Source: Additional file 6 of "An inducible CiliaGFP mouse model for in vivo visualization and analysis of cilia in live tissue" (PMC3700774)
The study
The authors made a mouse that carries the cilia-localized receptor Sstr3 fused to GFP in the ROSA26 locus, switched on by Cre, and tested its use for viewing cilia in live and fixed tissues. They also examined sperm, whose flagellum (tail) is related to motile cilia.

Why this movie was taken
It is the wild-type reference for a companion movie of sperm from CiliaGFP mice. The animal here is wild type and carries no Sstr3::GFP. According to the methods, sperm were released from the epididymis into Whittens-HEPES buffer for 10 min, then incubated for 1 h with bicarbonate and albumin to capacitate them. The image is a single grayscale panel of differential interference contrast (transmitted light); there is no fluorescent marker, and brightness does not report any protein. There are 100 frames, given as 10 fps; the paper does not say whether that is the capture or the playback rate. No clock or scale bar is visible in the first and last frames.

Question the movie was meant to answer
What, if anything, do live wild-type sperm and their flagella do over the recording, and does this differ between individual sperm?

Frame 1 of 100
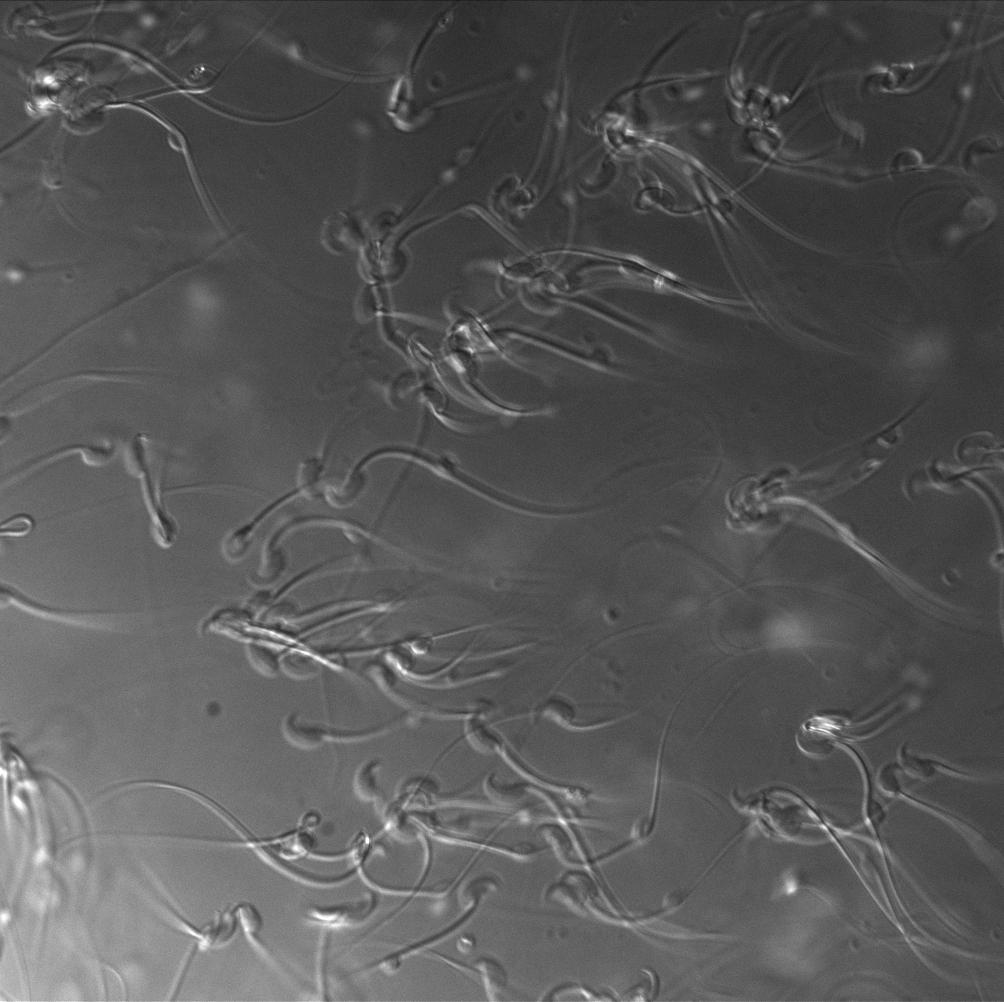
These are mature mouse sperm, each built to carry a compact nucleus to the egg. The sickle-shaped heads have the hook typical of rodents, with the acrosome capping it. Behind each head, the thicker midpiece wraps mitochondria around the 9+2 axoneme, and the long principal piece then thins toward the tip. Dynein motors, fuelled by ATP from the midpiece and from glycolysis along the principal piece, slide the axoneme's microtubule doublets to bend the tail. In other work, bicarbonate raises cAMP through soluble adenylyl cyclase and speeds the beat, albumin removes cholesterol, and calcium entry through CatSper drives the deep, asymmetric bends of hyperactivation. This unlabelled wild-type sample sets the baseline for how individual flagella behave after capacitation.

Many sperm are gathered head to head in small clusters with tails fanning outward, probably agglutinated; others lie singly. Their flagella hold different shapes, from gentle arcs to sharply angled or hairpin-like tails. Small swellings along some tails are probably retained cytoplasmic droplets, common in epididymal sperm, and a droplet at a sharp bend can mark a hairpin. Several tails fade out distally, either because they leave the focal plane or because they are beating. One frame cannot separate beating from fixed curvature, or show which cells are alive.

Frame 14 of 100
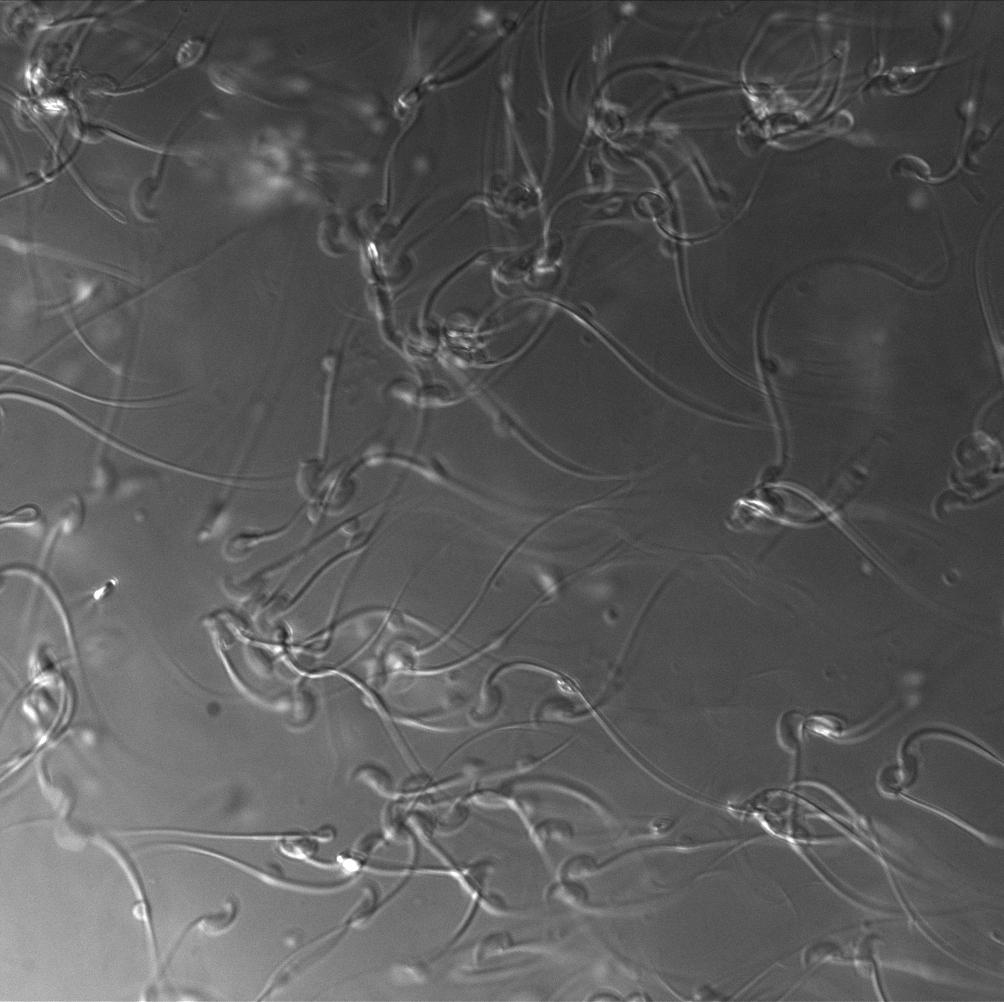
Many of these sperm are alive and actively bending their flagella: tails that were gentle arcs become S-shaped or sharply curved within 13 frames, and others swing to new directions. The heads of many clustered cells barely shift, as in the group with a tail now sweeping up from it in a deep S. Dynein-driven sliding is therefore probably bending tails whose heads are held, by agglutination or by sticking to the glass, so the force swings the tail instead of carrying the cell forward. One cluster does move inward from the field's edge, probably pulled by its own tails or carried by flow, and some single cells appear and leave.

Not every cell joins in. Beneath the upper central heads, a thick strand, probably a midpiece, and the long tail continuing from it keep exactly the same line, so this flagellum is probably rigid or stuck to the glass. A small closed hairpin at the edge keeps its shape but bobs by about half a head length; the rest of that cell lies outside the field, so its activity cannot be judged. The deep bends are compatible with hyperactivation, but frames this sparse cannot give beat frequency or a sustained asymmetry.

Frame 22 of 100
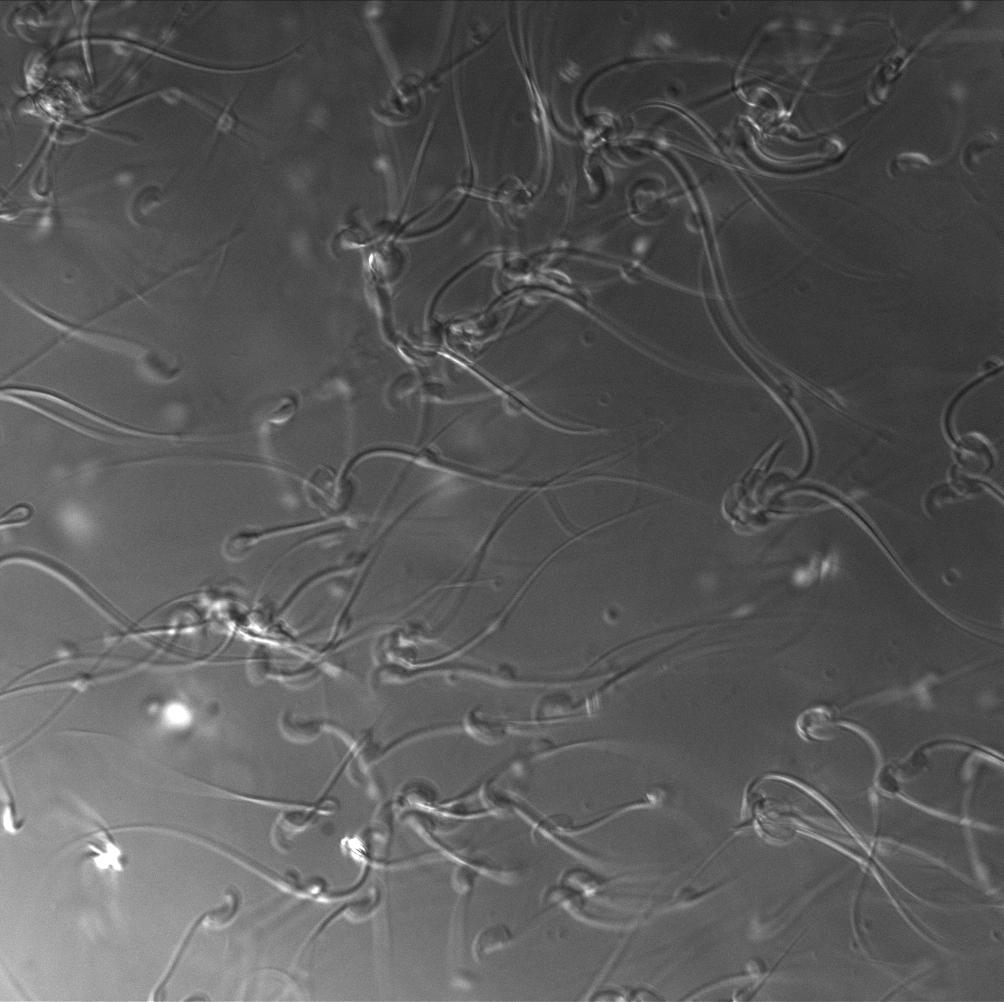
Two outcomes of the same flagellar motor now show side by side: progress in free sperm and swinging in held ones. The cluster that entered from the field's edge has kept advancing frame by frame and has now reached a stationary group, its tails trailing behind. This steady, heads-first path makes swimming by the combined thrust of its flagella more likely than drift, especially as neighbouring heads stay put, though local flow is not excluded. Whether the two groups have stuck together or merely overlap cannot be told yet.

Among held cells, one head below that group stays almost in place while its midpiece goes from nearly straight to strongly arched and back. Dynein activity has probably switched between opposite sides of the axoneme, pivoting the tail about a tethered head. These reversals occur within one or two frames, so the beat is undersampled. The small hairpin at the edge stays closed but again shifts by up to about half a head length; the unmoving tail below the upper central heads is the firmer case of an immotile flagellum.

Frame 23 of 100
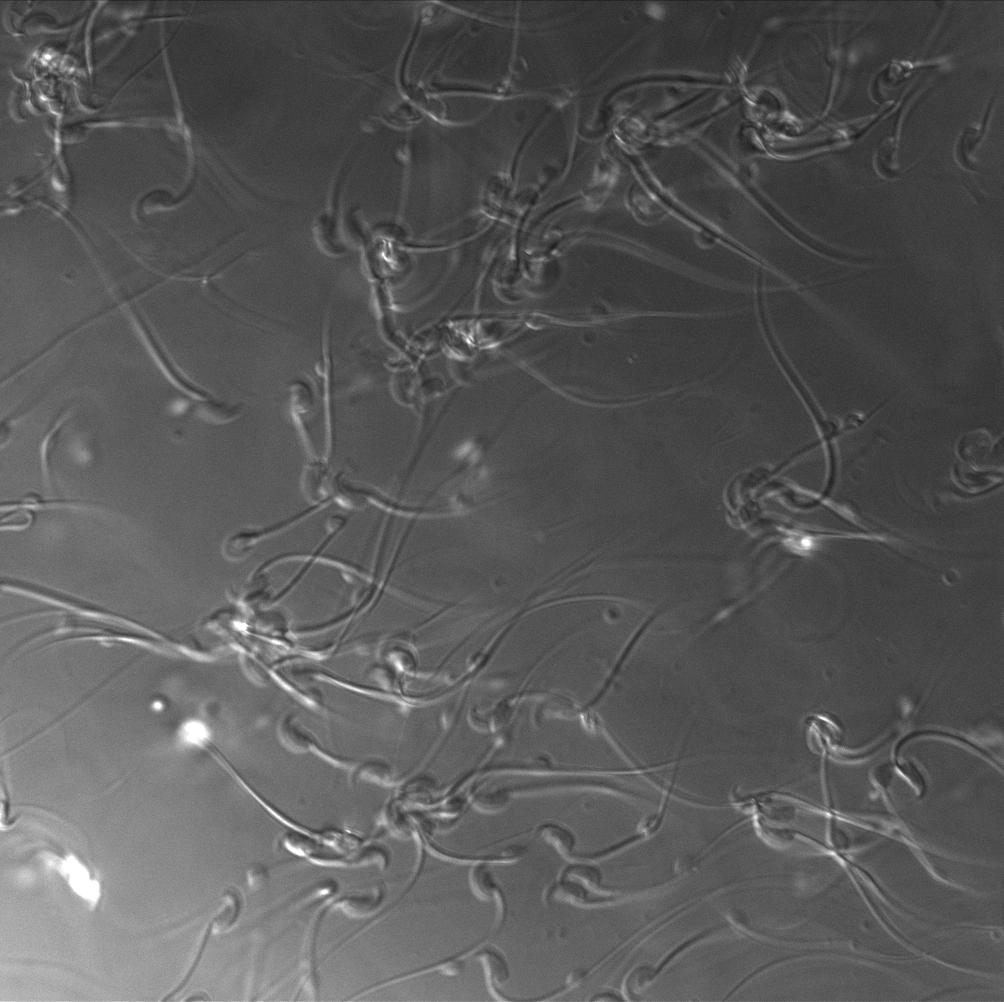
The held sperm keep cycling their flagella through large bends, so dynein is still being switched between opposing sides of the axoneme. In this single step, the tethered head below the merged group stays put while its arched midpiece straightens again. The deep S-shaped tail of the group farther along shifts sideways and loses its earlier sweep, and a looped tail in another group flattens. Repeated reversal argues against fixed curvature in these cells, but such large changes within one frame still hide beat frequency and wave direction.

The travelling cluster has gained little ground. Its heads remain against the stationary group while its trailing tails draw closer together, probably because contact or head adhesion now resists their thrust, though one step cannot show attachment. By contrast, a loose sperm above them probably moved forward by more than a head length and turned, if it is the same cell. The small hairpin holds its shape as another tail crosses beside it.

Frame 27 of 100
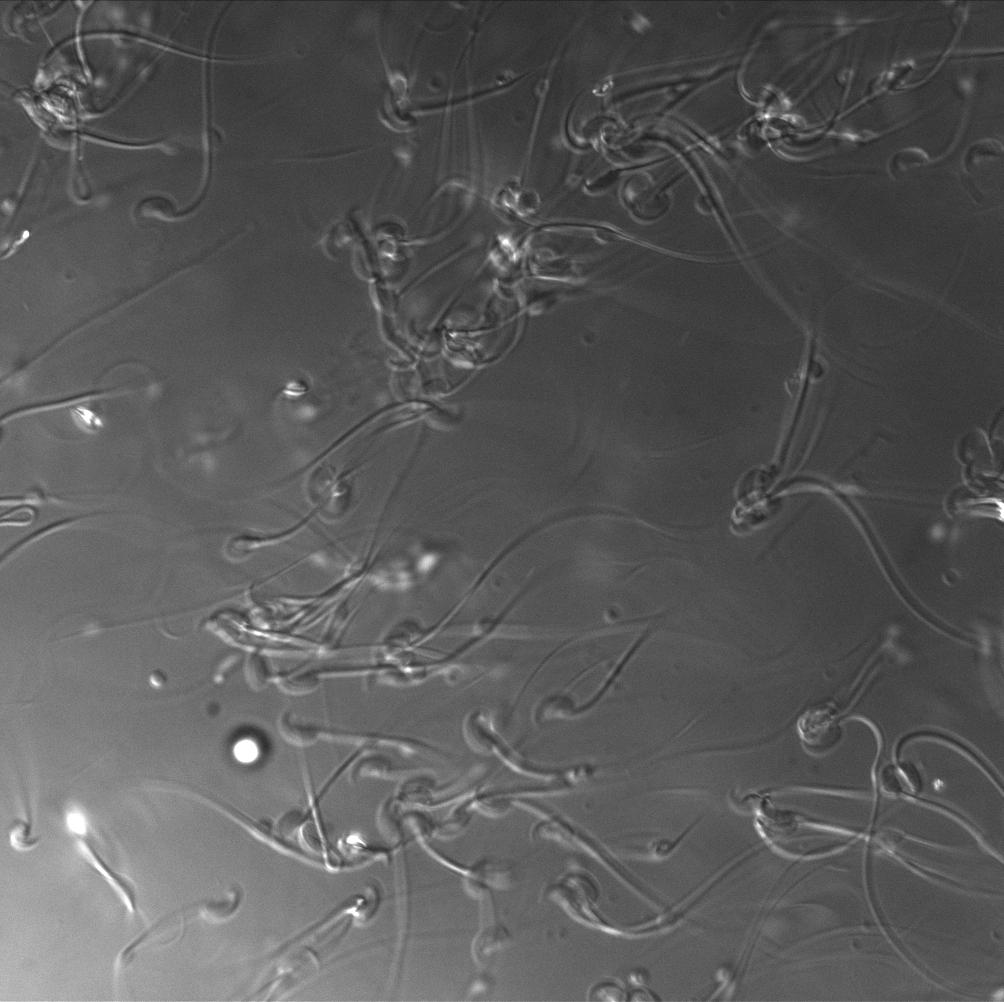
The stationary group's cells remain held while the travelling sperm cluster seems to get past them, which weakens my idea that contact or adhesion was stopping it. Its probable heads, now an out-of-focus body, shift along the far side of the group frame by frame, and the trailing tails no longer extend behind, so the cluster probably swam over the group at another depth. A nearby round particle drifts a shorter distance and a smaller one barely moves, making uniform flow a poorer explanation than flagellar thrust, though identity is uncertain through the defocus.

The tethered sperm below keeps its head in place while its midpiece arches for two frames, then straightens again, extending the repeated reversals. A tail of the group farther along swings from beside its neighbours to a long outward sweep, so its dynein is still driving large bends. The edge hairpin stays closed while it bobs, so its fold looks fixed, but whether the unseen part of that cell is beating cannot be told.

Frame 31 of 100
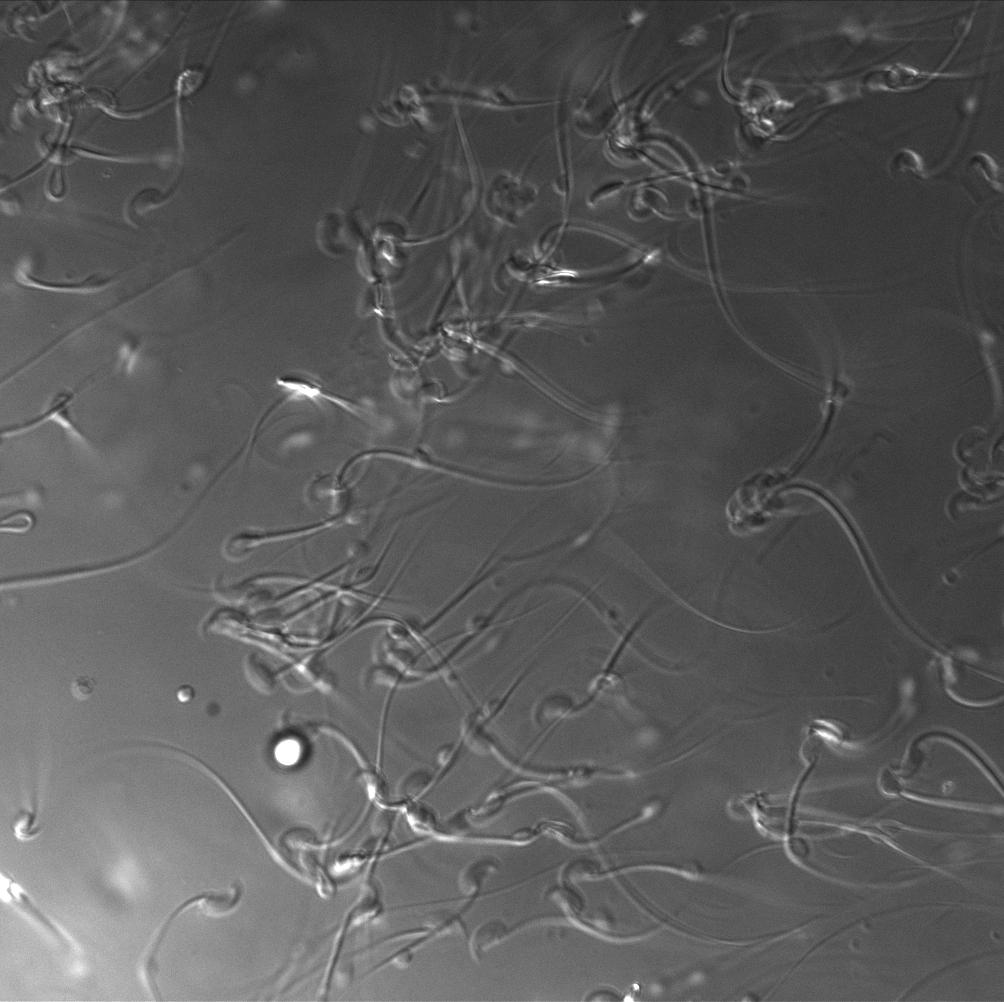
The held sperm keep beating, and one now hints at a regular rhythm. In the group beside the drifting bright particle, a long tail bows outward, disappears from that path, and returns to nearly the same arc on alternate frames. Its dynein is probably switching sides rhythmically, completing roughly an odd number of half-beats per frame; a few undersampled cycles still cannot fix the frequency. Nearby, the tethered head stays put as its midpiece arches, straightens and arches again. A group farther along repeatedly changes its tail from a curve to a straighter line and back, again without carrying its heads away.

The probable travelling cluster moves farther from the stationary group as an increasingly blurred body. It outpaces the drifting particles, which favours swimming over flow alone, although its identity is now weak. The edge hairpin stays closed. On the uppermost cluster, a rounded, grainy body, probably a retained cytoplasmic droplet, is carried by more than a head length at the end of a swinging midpiece, and the tail turns sharply there; that cell is active, even though its kink persists.

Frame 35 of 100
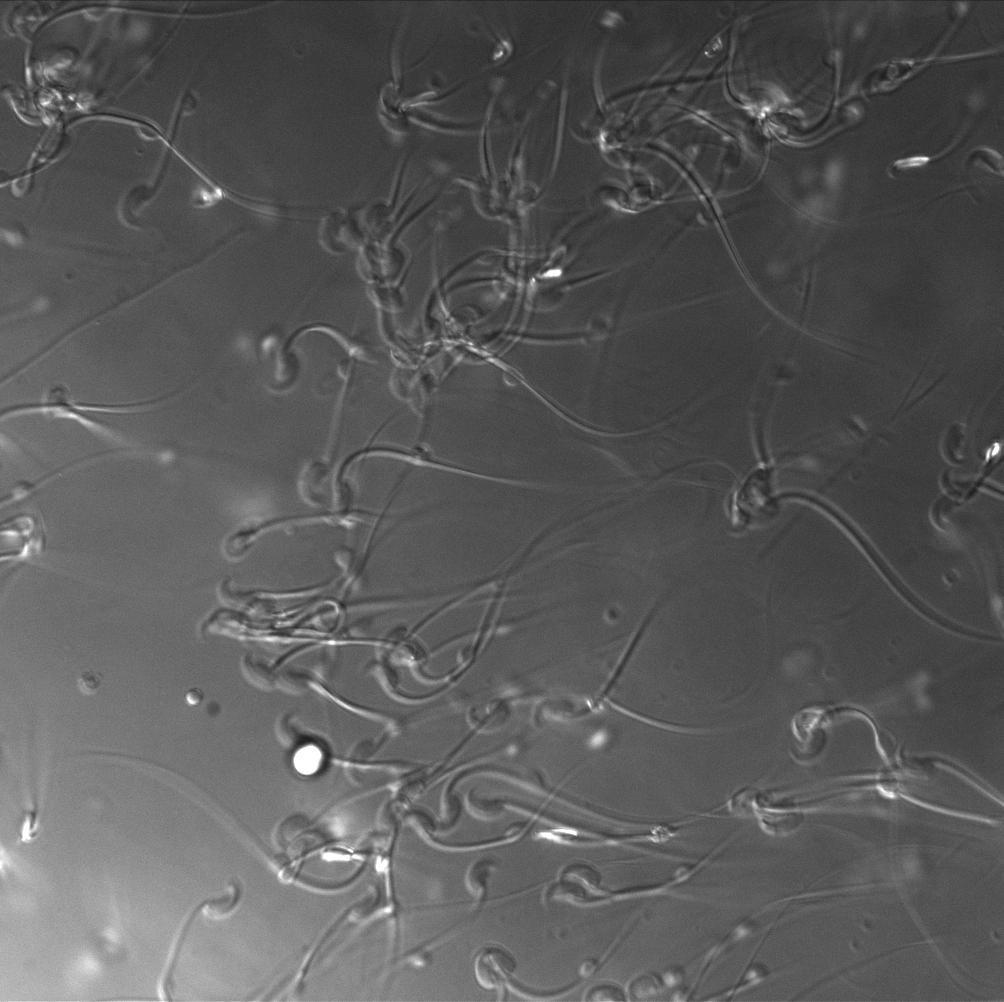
Held sperm are still beating, and several heads now also roll, so their tails do not push in a single plane. A lone sperm toward the upper edge shows its flat, hooked face, then its thin, bright edge, while staying nearly in place. The sperm between the two central groups does the reverse, turning from edge-on to face-on. In other work, an out-of-plane flagellar component drives rolling, and mouse sperm need CatSper to roll normally (PMC5362262); here, neighbouring tails could also tip a head.

The long tail by the drifting particle bows outward in frames 31, 33 and 35 and leaves that path in 32 and 34. Two more returns strengthen the case for regular dynein switching, although its true frequency remains aliased. The tethered sperm again straightens and re-arches.

The edge hairpin looks wider where another cell overlaps it, so this frame cannot show whether it has opened.

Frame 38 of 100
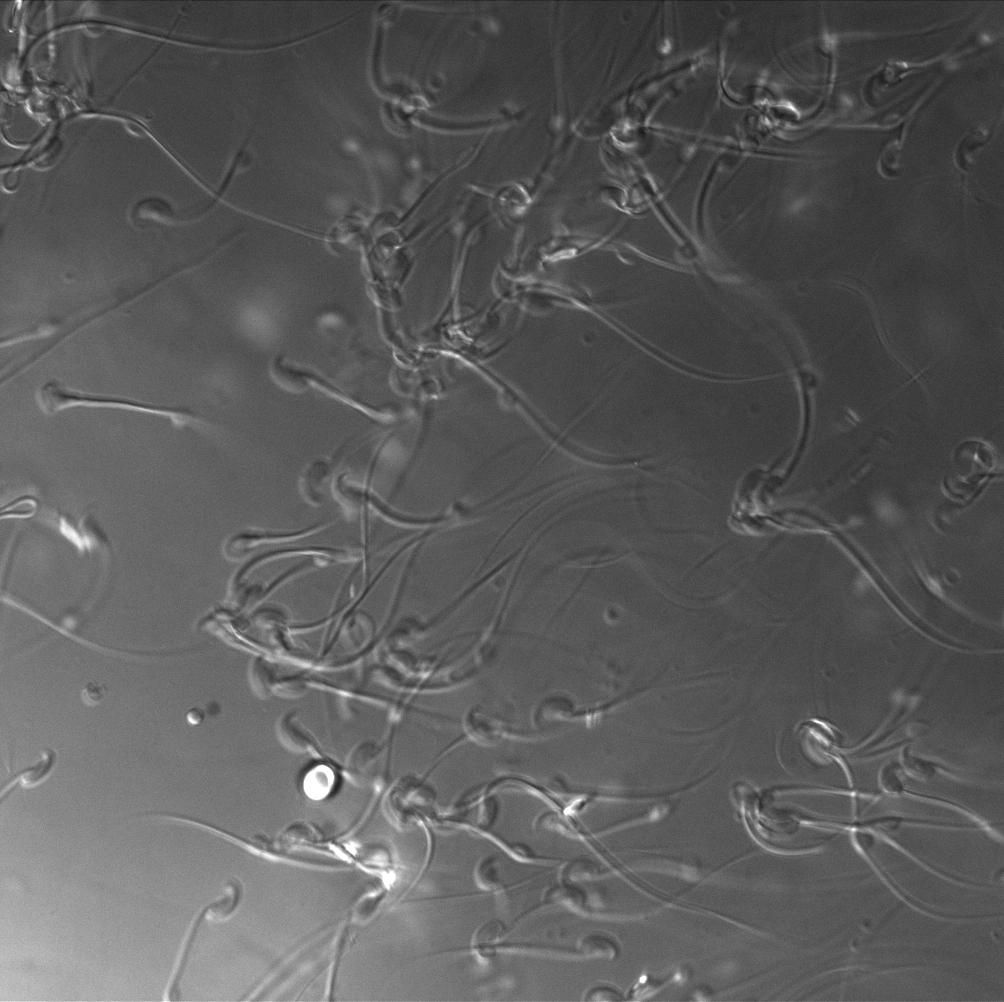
Two held sperm are now beating with a two-frame return, so regular dynein switching is more than one cell's habit, though not shared by all. The long tail by the drifting particle is bowed in frames 35 and 37 and lies straighter in 36 and 38. A lone sperm below the uppermost cluster is straighter in 35 and 37 and more curved in 36 and 38. The tethered sperm does not follow them: its midpiece arches in 36 but is nearly straight in 37 and 38, so its switching keeps different time. If 10 fps is the capture rate, the first two cells would beat near 5 Hz or an odd multiple of it; in other work, mouse sperm beat at about 4 Hz in a hyperactivated cell and about 9 Hz after bicarbonate (PMC4354980). Other clustered tails change shape less regularly.

The edge hairpin is small and closed again, close to its former place, with an actively bending cell curved beside it. Its earlier widening was therefore probably overlap rather than opening.

